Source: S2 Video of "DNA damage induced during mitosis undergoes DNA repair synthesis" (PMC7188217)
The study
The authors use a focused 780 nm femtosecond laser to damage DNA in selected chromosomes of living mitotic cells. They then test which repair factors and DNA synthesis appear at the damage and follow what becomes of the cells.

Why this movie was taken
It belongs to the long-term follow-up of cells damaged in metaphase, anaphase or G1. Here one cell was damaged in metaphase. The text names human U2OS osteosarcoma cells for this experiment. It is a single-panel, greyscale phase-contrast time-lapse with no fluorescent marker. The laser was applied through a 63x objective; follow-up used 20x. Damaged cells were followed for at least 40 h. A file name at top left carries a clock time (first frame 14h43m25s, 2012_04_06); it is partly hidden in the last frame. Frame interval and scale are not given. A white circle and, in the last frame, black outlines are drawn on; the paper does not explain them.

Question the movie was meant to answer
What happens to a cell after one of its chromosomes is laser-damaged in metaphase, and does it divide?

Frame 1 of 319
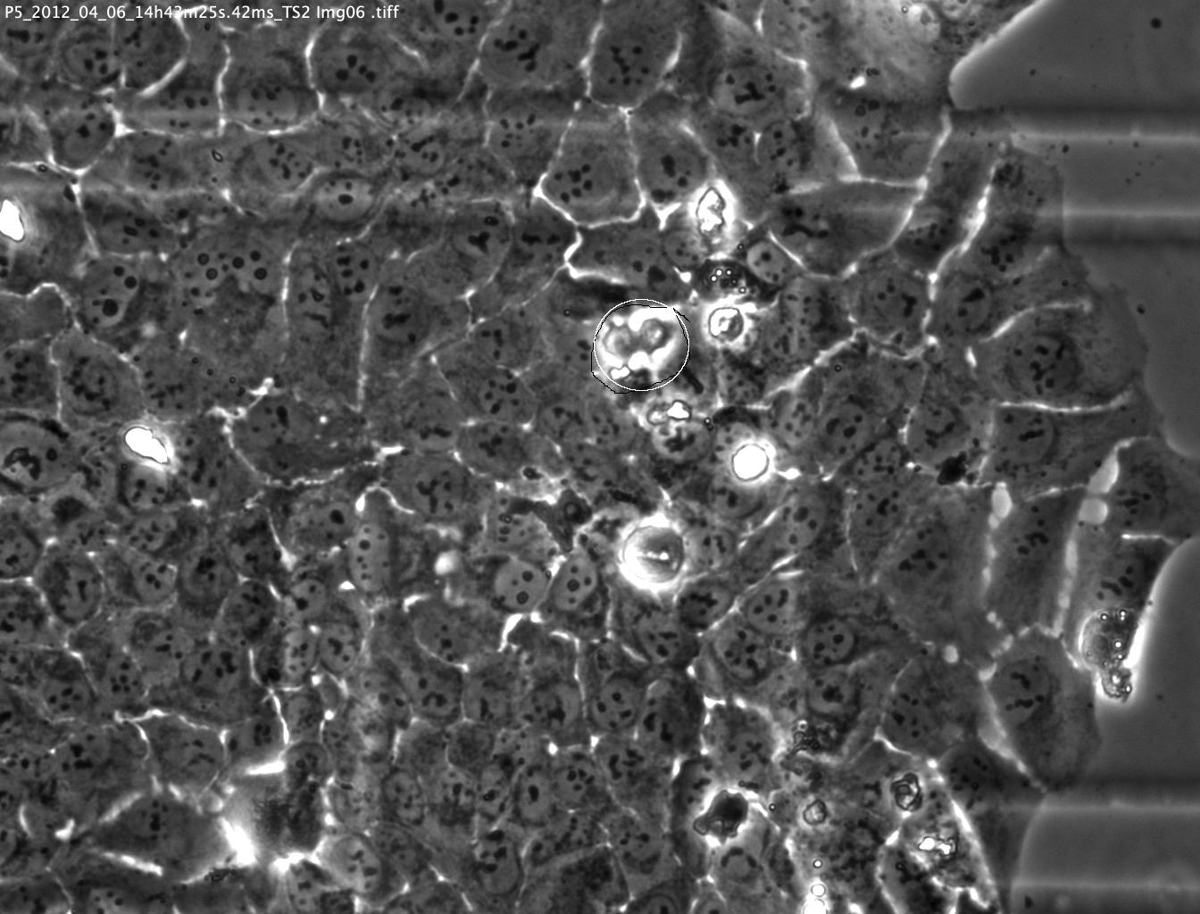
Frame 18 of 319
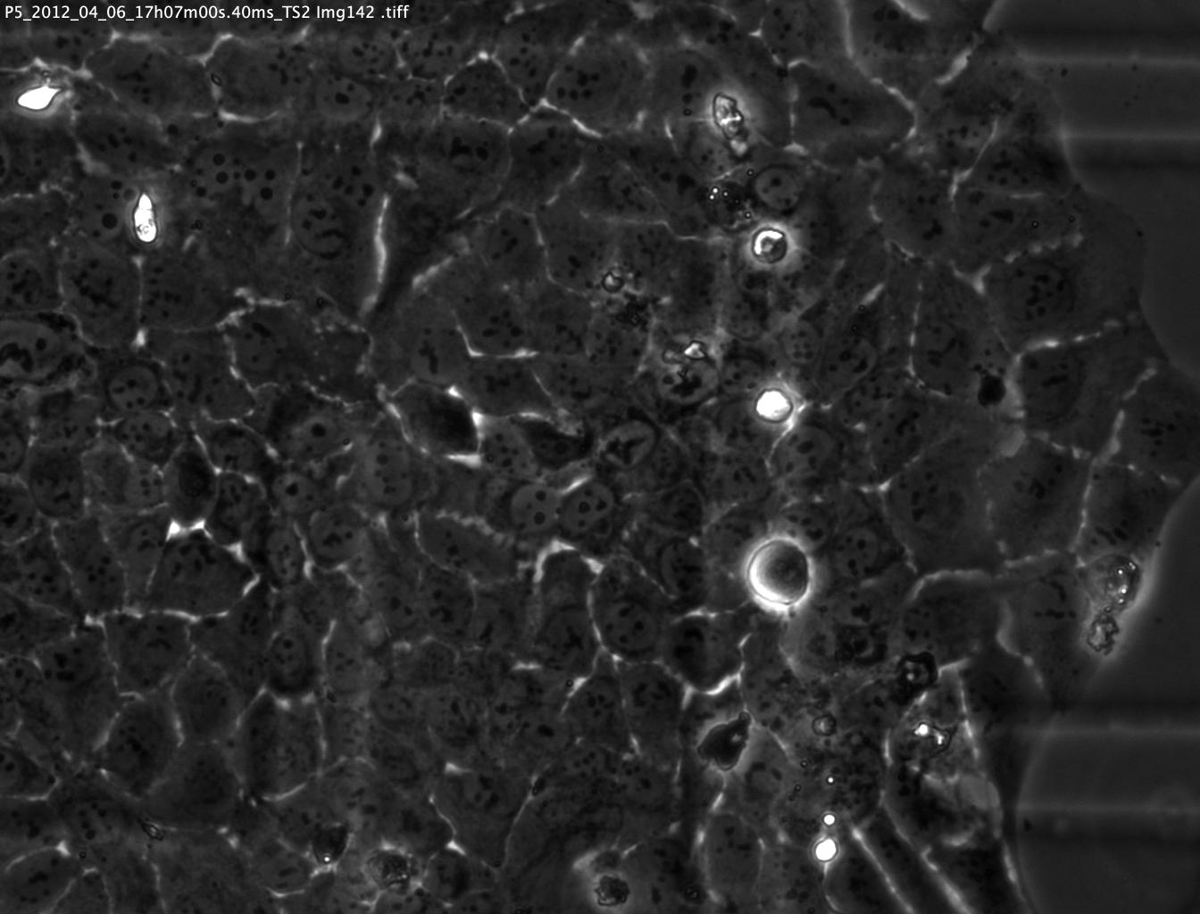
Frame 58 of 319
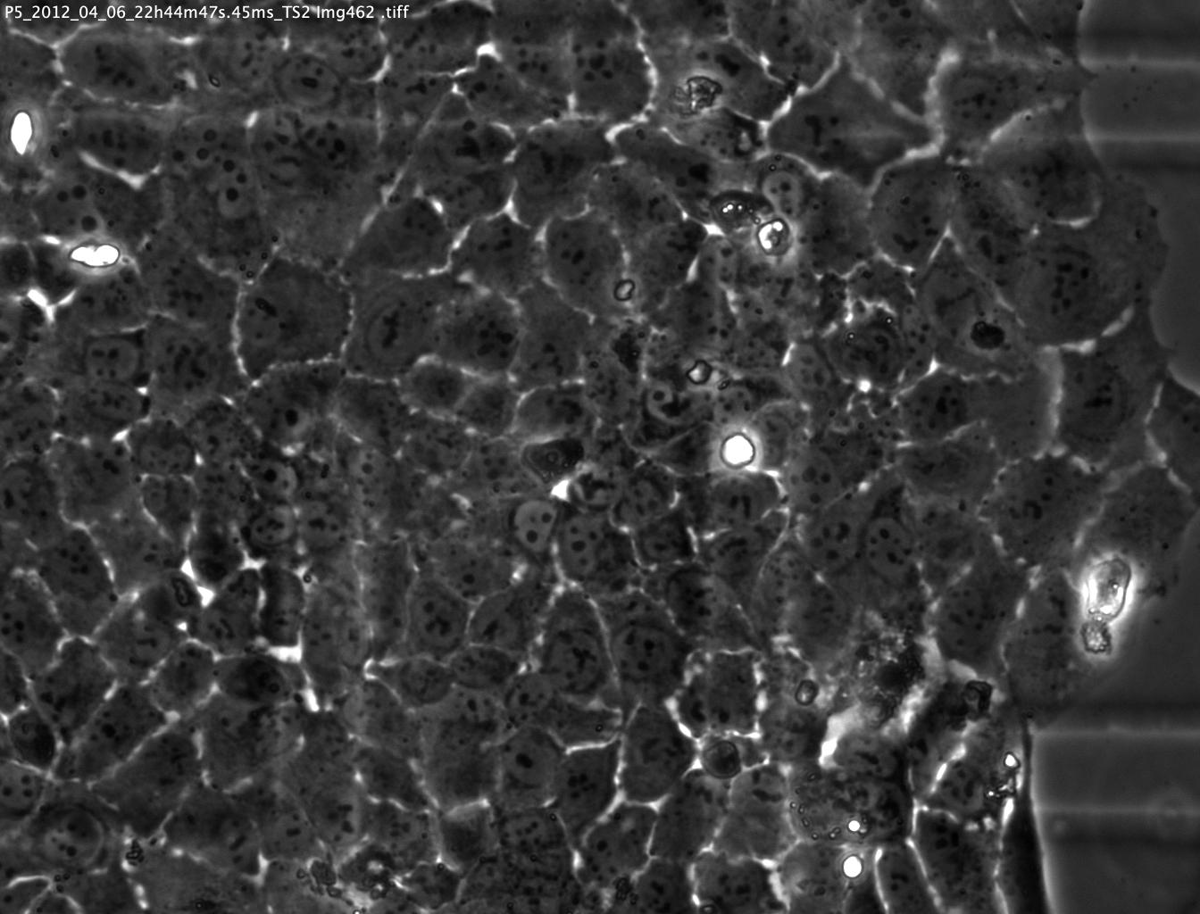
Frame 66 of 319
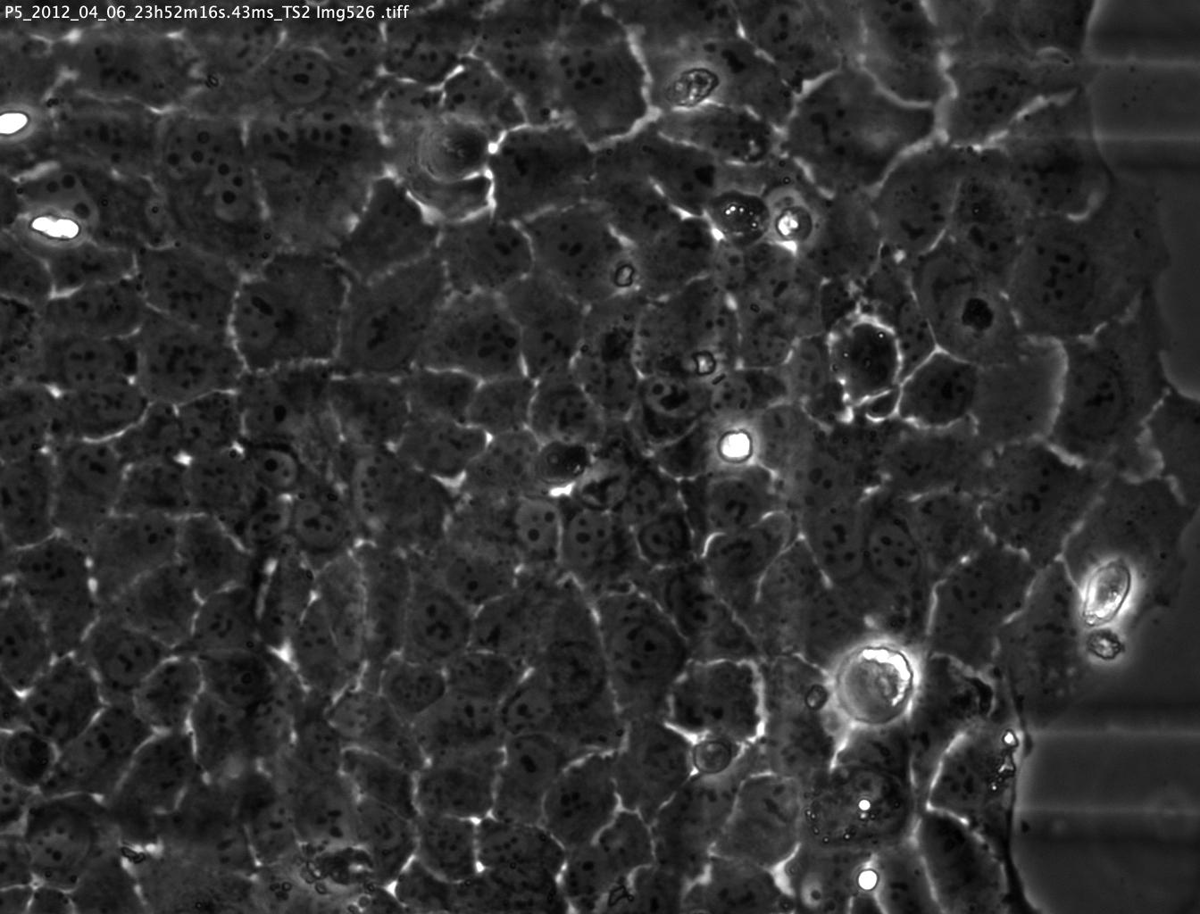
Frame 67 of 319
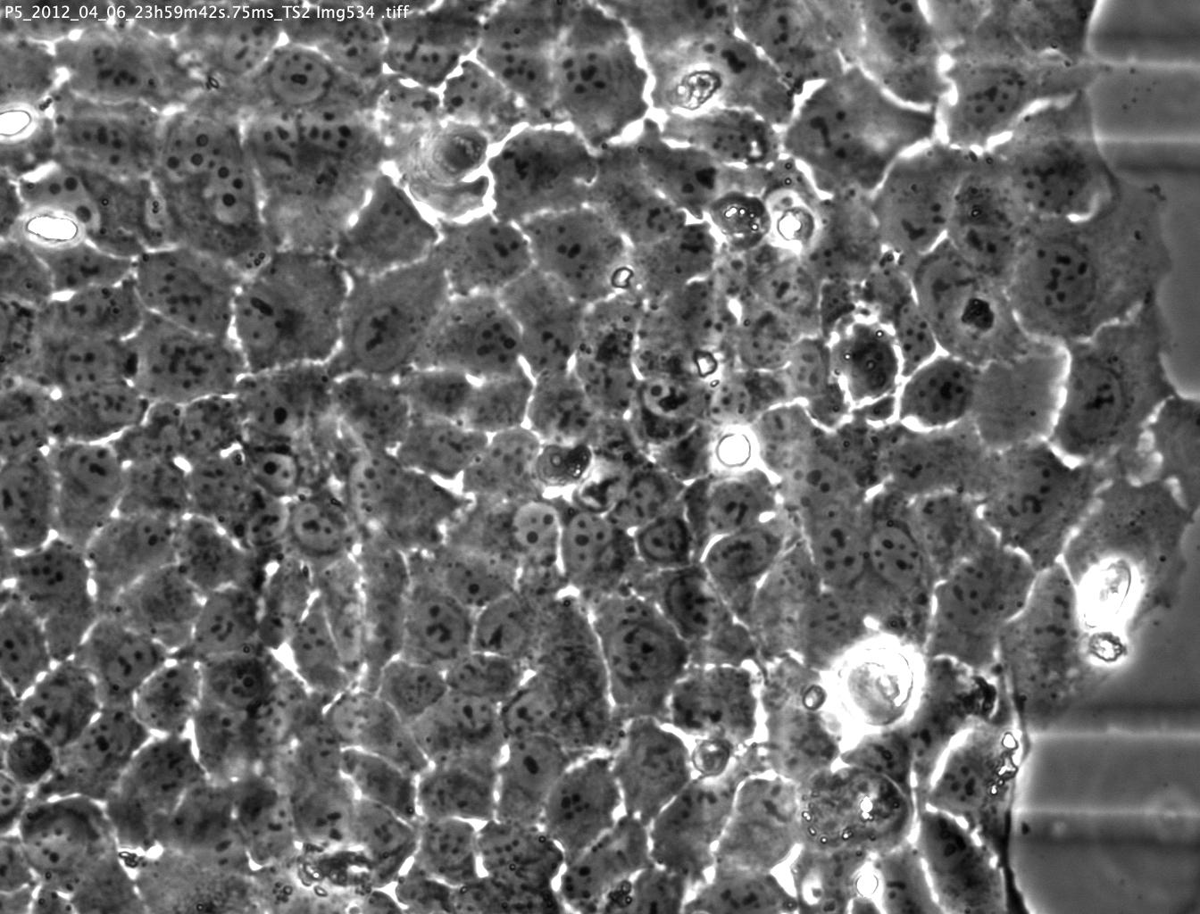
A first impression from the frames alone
Damaged-lineage daughter and a nearby pair born within the same hour all stay undivided for about 44 h while touching neighbours divide. Seen: the circled flat cell keeps its nucleoli and never rounds to frame 319. The two daughters of the adjacent metaphase cell, not known to be irradiated, also never round. Cells touching the circled one complete mitosis around frames 222-231, 240-254 and 250-260. Inference: laser damage is not needed to explain the missing second mitosis. Local crowding, naturally slow cycling, a shared diffusible or scattered-light effect, or unrecorded irradiation of the neighbour could explain it. This weakens a simple reading of damage followed by arrest.

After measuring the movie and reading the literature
Undivided damaged cell in a slow, crowded field
The laser-damaged cell and both daughters of a nearby dividing cell stay undivided for about 44 hours, but so do the six other early-born cells that could be followed in this crowded field, so this movie alone cannot show that damage stopped the cell cycle.

The tests that would decide the cause could not be run: there is no targeting log, density was not varied, and there is no cell-cycle marker. What follows is a count from one movie.

The non-division is real. The circled cell, followed through the authors' own circle, stays flat with visible nucleoli and never rounds. The mitotic cell below it passes through anaphase in frames 3-5; both daughters can be followed for about 44 hours without rounding and end inside the lower black outline. Other mitoses are obvious in the same crops.

The circled cell is not a daughter, however. It begins to cleave and is one mass by the second frame; the paper prints it as a furrow regression (Fig 10B). It and a normally divided pair are not like with like.

The dividing neighbours are weak controls. The left one was already in interphase early on, and the others were not traced to birth. The fairer comparison is with cells born early in the movie. Six such daughters from four other mitoses were followed, some less securely; none divided in 38-44 hours. With the lower pair that is 0 of 8; two sisters were lost and three more possible early births could not be followed. The field as a whole is slow: about 45 divisions from about 160 nuclei in 44.6 hours, both counts by eye, roughly a quarter of that expected at the paper's 37-hour cycle.

Several measurements go against a general failure to cycle. All eleven published control times are 29-43 hours, nine of nine undamaged G1 sisters divided, and only three of my eight windows exceed 43 hours. The S4 cell also stays undivided although its field is sparse. The control table does list only cells that divided.

Crowding or natural quiescence is the best explanation for the lower pair, but it is inferred. The main rival is that the authors irradiated this pair too: they outlined it, and outlines in S3 and S4 enclose the cells they followed. It may belong to the ten 'both senescent' sets of Fig 9A. Residual nocodazole or light exposure could also slow the field. A bystander effect has no specific support: a touching neighbour divides, and undivided cells lie far away.

Post-mitotic arrest without applied damage is known, as are density effects on division (abstracts). The modest lesson is that this movie alone does not separate damage from failed cytokinesis or a slow field.

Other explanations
1. The lower pair was irradiated too (about 35%). For: the authors outlined exactly these two cells, final-frame outlines in S3 and S4 enclose the followed cells, and Fig 9A lists 10 sets with both daughters senescent. Against: no circle or frame-1 outline on it; Fig 10B marks only the upper cell. It could equally be a followed control.
2. Bystander signal or scattered light (under 5%). For: none specific. Against: at least the left touching neighbour divides, and undivided early-born cells lie several hundred pixels away.
3. Residual nocodazole (40 ng/mL in Methods) or phototoxicity slowing the field: may contribute; fits the field rate; washout is not described and this is untested.
4. Damage-induced arrest of the circled cell: not excluded, confounded by furrow regression. The paper's 28 metaphase cells carry that claim, not this movie.
5. Tracking error: unlikely for the lower pair (ends inside the authors' outline); possible for the f19 and f24 cells.

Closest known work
Nearest opened: PMC7188217 (source): same circled cell, reported as furrow regression; no comparison with the lower pair or the field. 
PMC5364389 (opened): undamaged cells can enter p21-dependent G1 arrest after mitosis, with sisters alike; same kind of outcome, but non-transformed cells with a reporter.
PMC7401452 (opened): the group's review, repeats 21% and 37% redivision; no neighbour comparison.
Seen as abstracts only: PMC7617330 (dense epithelia hold cells in G2), PMC7174381 and PMC6063886 (contact inhibition; the latter says it is lost on transformation, a caution for U2OS); PMC2928297 (chromosome-tip damage in anaphase inhibits cytokinesis in PtK2); PMC3941530 (microbeam bystander effects).
Left as new: only the count within this one movie, 0 of 8 followed early-born daughters and a low field rate.

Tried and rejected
The first automatic circle search found no frames; a local-contrast version found 94. That the nucleus above is the circled cell's second nucleus: dropped, it is a separate flat cell at frame 14. That the late-dividing cell at (447,383) came from the f45 mitosis: dropped, it is an older neighbour. Following three more possible early births (f13-28, f34, f52): pictures were no longer available, so untested. Division rates in S1, S3 and S4: not measured because of defocus and magnification changes; the look at S3 first and last frames is not used as evidence. A search for U2OS density-dependent quiescence found nothing relevant.

